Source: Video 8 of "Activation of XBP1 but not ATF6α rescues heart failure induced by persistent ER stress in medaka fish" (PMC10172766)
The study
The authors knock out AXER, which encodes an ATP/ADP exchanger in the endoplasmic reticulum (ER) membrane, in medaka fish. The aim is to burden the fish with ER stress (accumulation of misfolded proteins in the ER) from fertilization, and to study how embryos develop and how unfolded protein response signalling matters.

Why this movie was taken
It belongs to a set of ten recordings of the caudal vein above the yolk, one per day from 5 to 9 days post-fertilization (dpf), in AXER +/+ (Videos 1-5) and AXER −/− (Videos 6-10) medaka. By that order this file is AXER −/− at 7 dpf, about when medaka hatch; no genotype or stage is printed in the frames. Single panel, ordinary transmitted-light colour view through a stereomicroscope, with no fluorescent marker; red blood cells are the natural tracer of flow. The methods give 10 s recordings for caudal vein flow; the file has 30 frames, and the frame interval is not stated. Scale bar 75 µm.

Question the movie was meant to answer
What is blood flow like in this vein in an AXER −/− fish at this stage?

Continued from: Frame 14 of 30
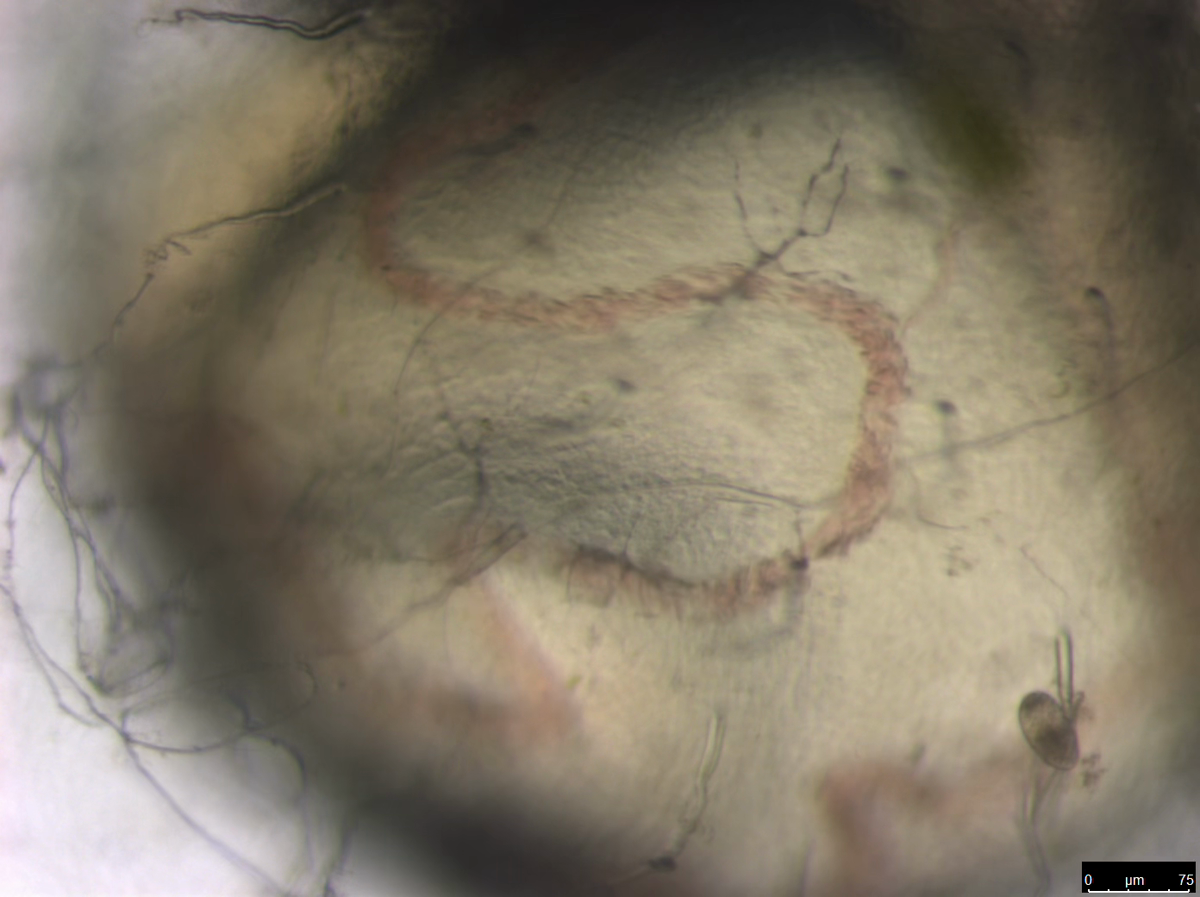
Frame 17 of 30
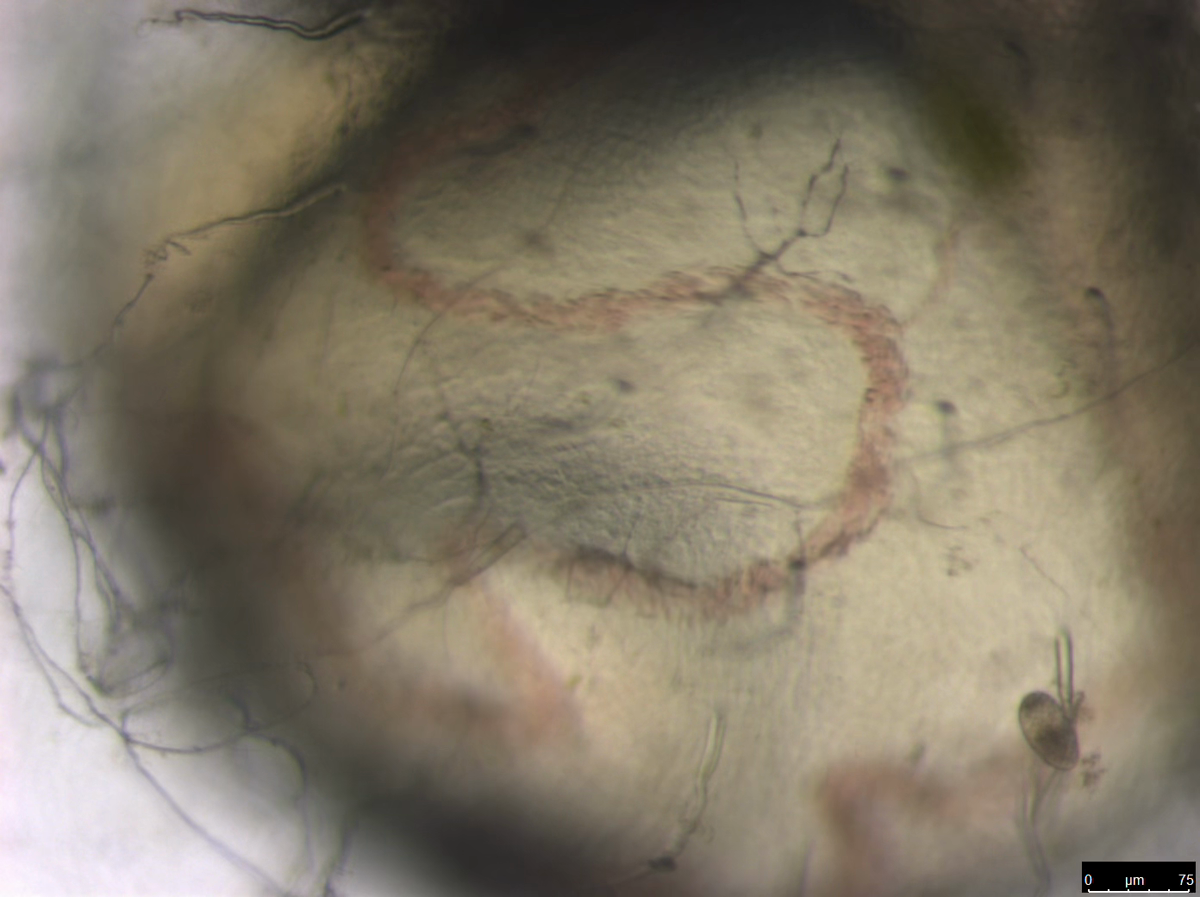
The blood moves on as a coherent column, about 9 µm over three frames, so the apparent loosening and regrouping of cells is transport and not jostling. On the upper stretch, slanting streaks slide toward the melanophore while new ones enter behind them. Beyond the bend, the plasma-rich gap drifts along the limb by about 6 µm, and the pack behind it follows.

The displacement hardly varies from frame to frame. A strongly pulsing flow sampled about three times a second would probably give uneven steps, so the flow reaching this vein is either smoothed by the vessels upstream or driven by weak beats. Sampling near the heart rate could also hide pulses.

The vein stays open along the same course. Low driving pressure, from poor pumping or downstream resistance, is my best guess for so slow a pace, but the heart is not in view.

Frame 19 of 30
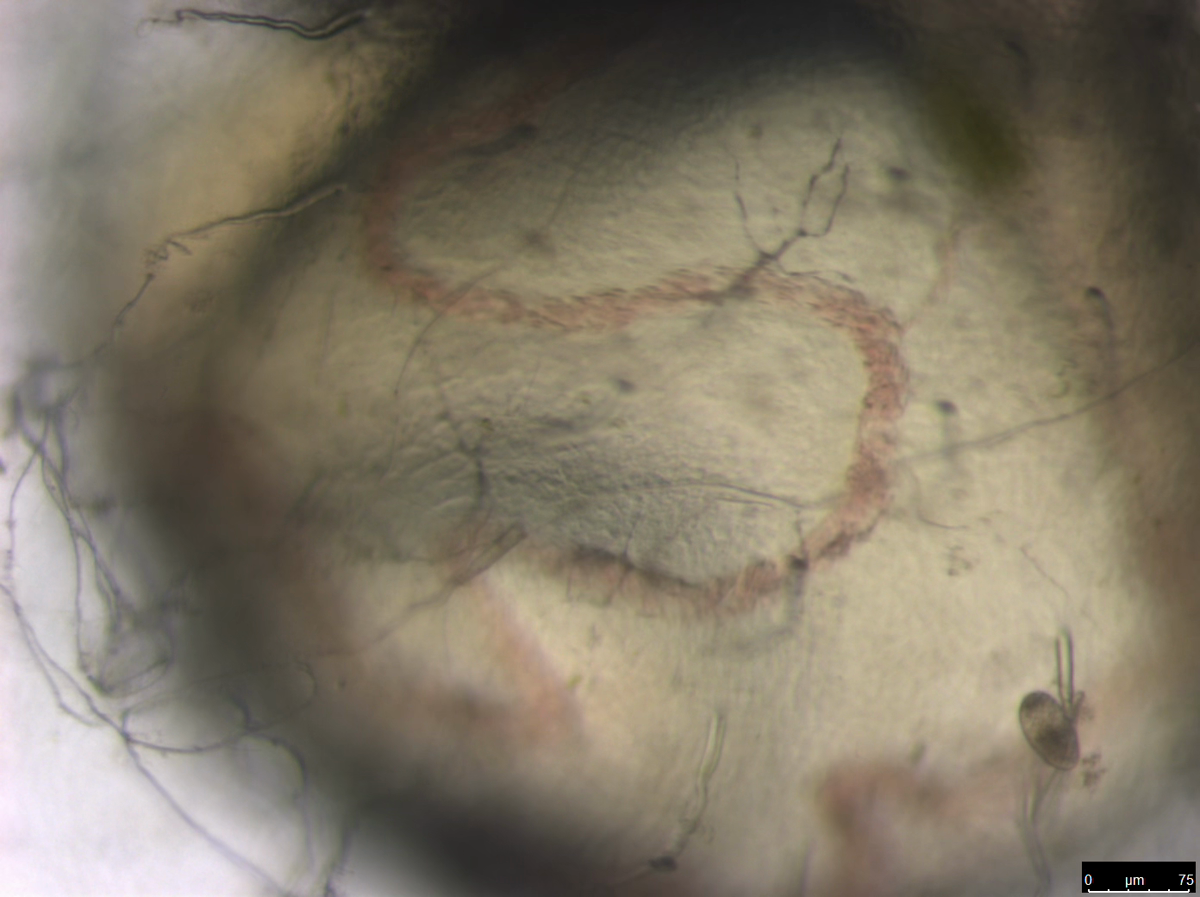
The red cells keep their slow, even advance: about 3 µm from frame 17 to 18 and about the same from 18 to 19. The slanting streaks on the upper stretch and the pale gaps between them move together toward the melanophore. There is no hold followed by a jump, so the flow shows no sign of intermittent pumping at this sampling.

In the side vessel, the file of red cells now reaches the outer edge of the bend as a thin thread, consistent with single cells joining the main stream. Its supply is sparse, so this branch probably contributes little of the blood in the main vein.

The main vein stays open and filled. Slow transport thus goes with a good supply of red cells, which argues against blood loss or anaemia as the reason for the pace.

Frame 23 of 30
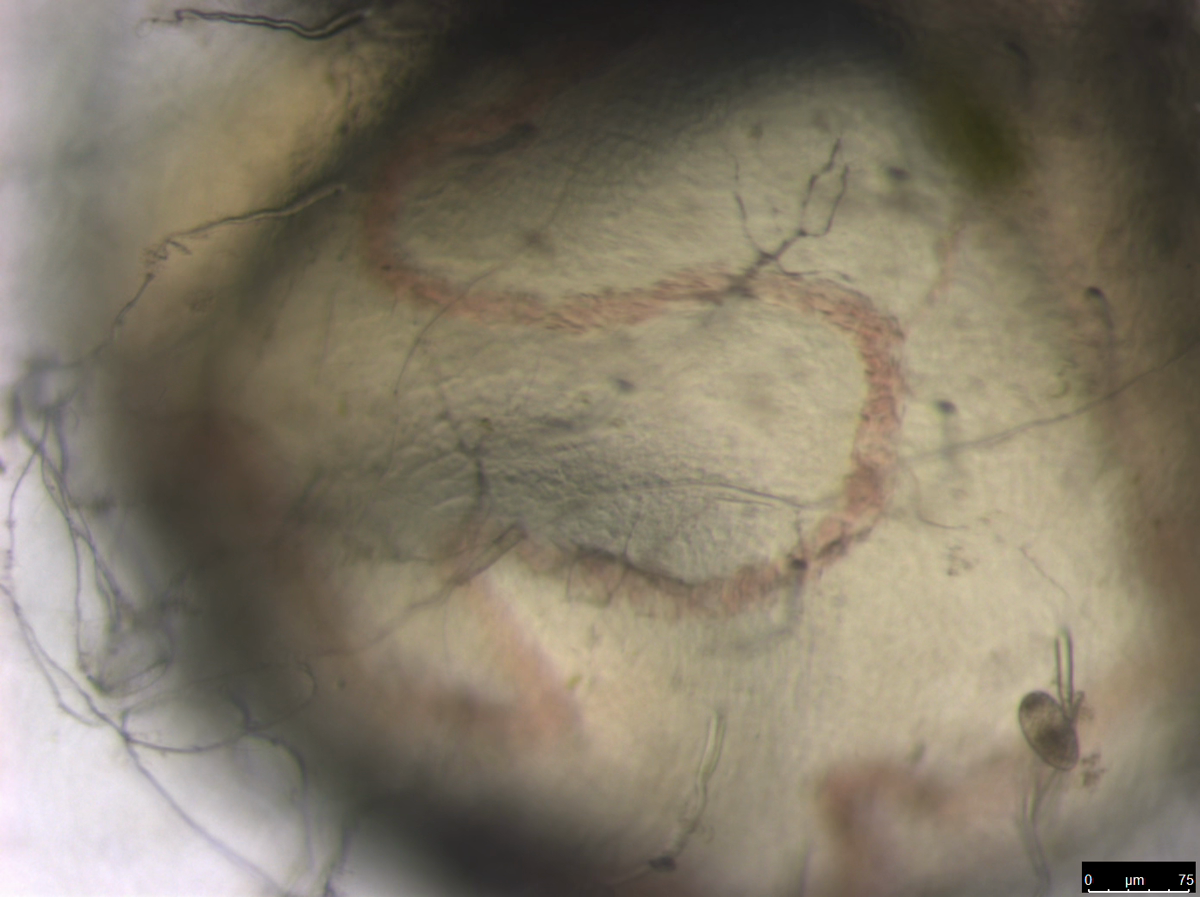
Blood continues through the bend at the same unhurried pace, about 12 µm in four frames on the straight stretches and nearer 8 µm in the bend. The upper stretch changes its look because one set of slanting cell groups has moved on and another has replaced it, while the melanophore's arms hold still.

The plasma-rich gap on the limb beyond the bend has moved up against the dark patch, pushed along by the pack behind it. The patch itself keeps its place while cells pass through, as expected where a vessel dips in depth.

Cells travel at similar speeds before and after the bend in a vessel of constant width, so blood is not piling up between them. If frames are a third of a second apart, the speed is roughly 8–10 µm/s, which is slow enough for individual clumps to be followed from frame to frame. The lumen remains open and well filled.

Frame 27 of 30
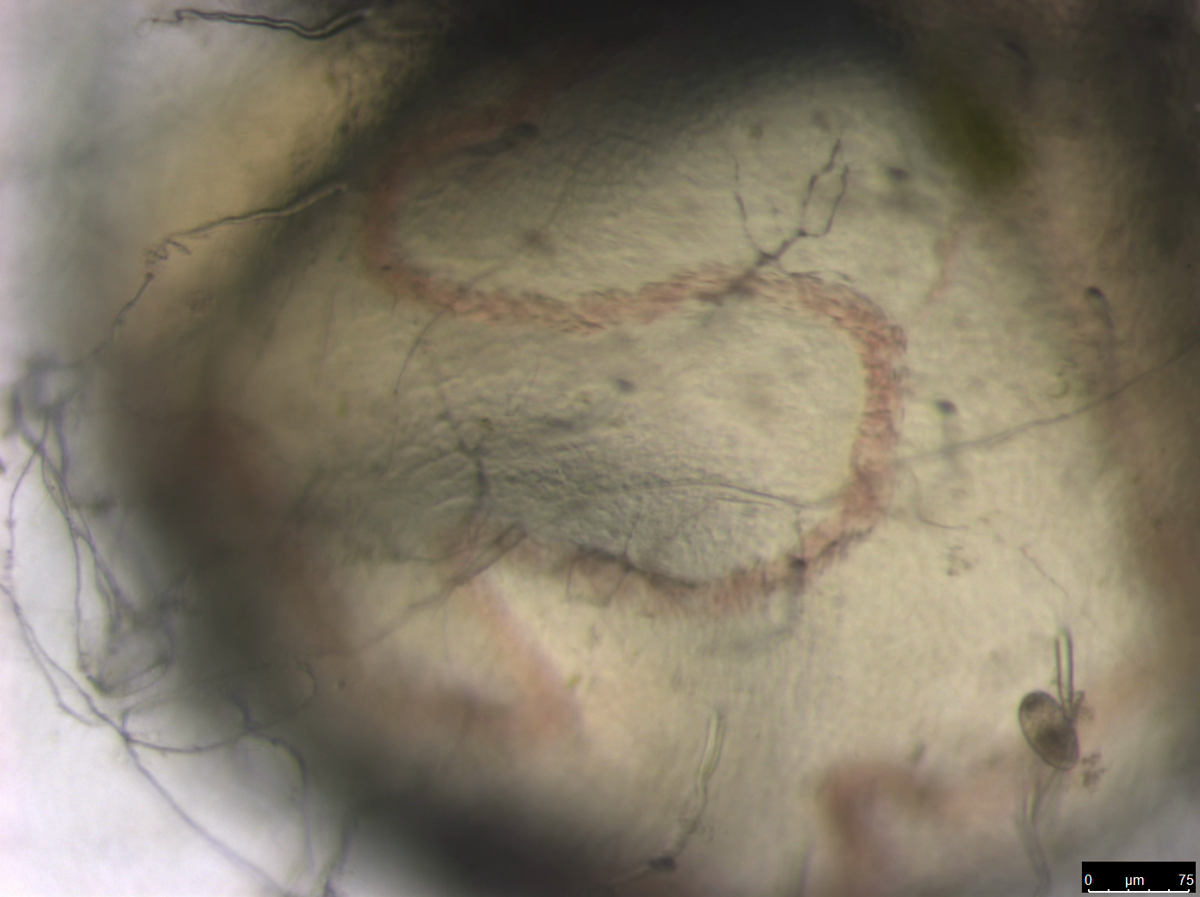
The red cells keep moving downstream in small, equal steps of about 3 µm, in a vein that stays open, full and fixed in course. The slanting strokes on the upper stretch and around the bend shift together by about 12 µm over these four intervals on the straight stretches, close to the length of a single elliptical red cell (probably about 10 µm).

Each cell takes about three to four frames to travel its own length, which is why single outlines stay crisp and recognisable. Cells in the core still lead those at the wall, so the packs keep shearing as they go.

The vein shows no surge, reversal, emptying or swelling. Supply and drainage are balanced at a low rate of flow, as expected if the whole circuit is running slowly rather than being blocked at this site. The movie does not show where the limit lies.

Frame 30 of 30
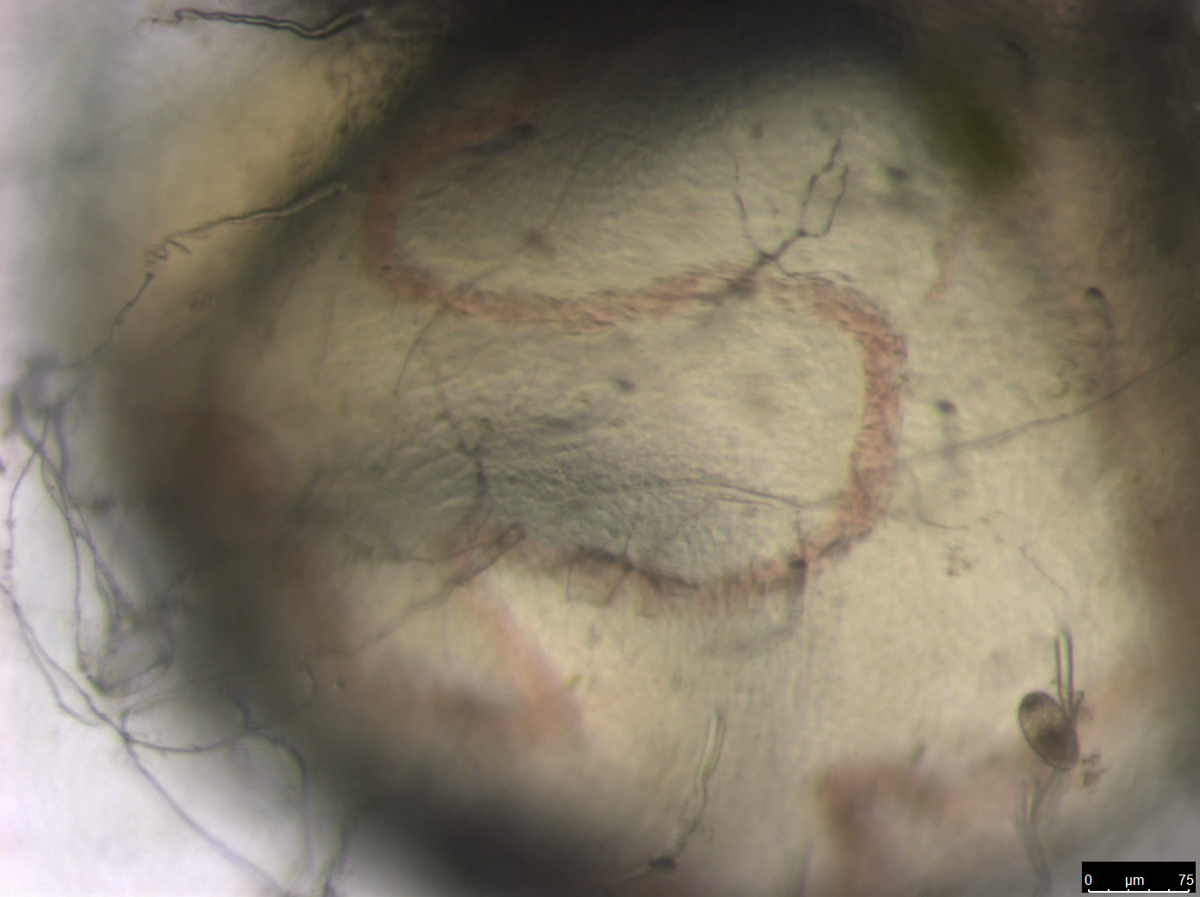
The movie ends with blood still flowing slowly and steadily, another 9 µm or so along the straight stretches in three frames. Longer streaks on the upper stretch are newly arrived cell groups. The dark patch beyond the bend fades slightly, probably because the plasma-rich gap is entering it and fewer cells overlap there.

Over the whole recording, cells advance roughly 80–100 µm in one direction without a stop or reversal. If that took 10 s, the mean speed is about 8–10 µm/s. The one departure was a brief faster spell around frames 3–6, coinciding with a small tissue nudge.

Red cell supply and vessel patency are therefore preserved in this presumed AXER −/− fish, but transport is very slow. In the +/+ recording presumed to be the same age, cells cannot be matched between successive frames and look smeared along the vessel. If the frame rates are equal, that means much faster flow. The cause, whether heart, vessel or blood, lies outside this view.

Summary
The vein is an endothelial tube that returns blood across the yolk toward the heart, and haemoglobin-filled red cells trace it. From frame 1 to 30 (about 10 s, if the stated recording length applies), it stays open on one S-shaped course, roughly 25–35 µm wide, and well filled.

Red cells move through it slowly and in one direction throughout, from the stretch beneath the melanophore, around the bend and down the limb beyond. They advance about 2–4 µm per frame, fastest in the middle of the lumen and slower near the wall. Between frames 3 and 6 the flow briefly quickens by up to about one and a half times while the tissue is nudged, and it then settles to an even pace with no pause or reversal. Speeds before and after the bend are similar, so supply and drainage stay balanced.

AXER loss should limit the ATP that chaperones use in the ER (in cultured human cells, losing AXER lowers ER ATP and BiP activity, PMC6113206). Any effect on heart, vessel or blood would be indirect, and the movie shows none of those steps.

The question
In this presumed AXER −/− fish at 7 dpf, blood flow is continuous but very slow: roughly 80–100 µm over the recording, or about 8–10 µm/s if it lasted 10 s. The vein is patent and rich in red cells in every frame, which argues against severe anaemia, vessel collapse or a complete block.

The companion recordings suggest that this is a real reduction. In the +/+ fish presumed to be the same age, and in the −/− fish presumed a day younger, cells are entirely replaced between successive frames and cannot be followed. In the −/− recordings presumed to be 8 and 9 dpf, cells are almost parked and then still. This comparison assumes equal frame rates and rests on one recording each. Pulsatility is not resolved, because frames about a third of a second apart are close to a medaka heartbeat. Weak pumping or high downstream resistance could each cause the slowing.

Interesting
1. A narrow vessel joins the main vein at the outer side of the bend, and its sparse file of red cells inches toward the junction, reaching it around frames 15–19, with a gap behind by frame 22. It is probably a tributary with intermittent red cell supply. Confidence is moderate, as it is partly out of focus. Fast imaging there in both genotypes could show whether small branches lose their red cells before the main vein stops.

2. Red cells lie mostly lengthwise or slanted in the upper stretch but look more crosswise in the lower limb (frames 1, 19, 30), and the crosswise bars travel with the flow. Local shear, packing or viewing angle could orient these elliptical cells. Confidence is moderate for the pattern and low for the cause. High-speed imaging with labelled red cells, compared with a briefly stopped heart, would test it.

3. The brief faster spell around frames 3–6 coincides with a shift of about 1.5 µm of the melanophore on the vein, while marks on the egg surface stay put. A twitch or yolk-sac contraction may push venous blood when the heart's drive is weak. Confidence is low, since uneven frame timing would also make cells seem faster. Filming heart, trunk and vein together at known frame times would test it.

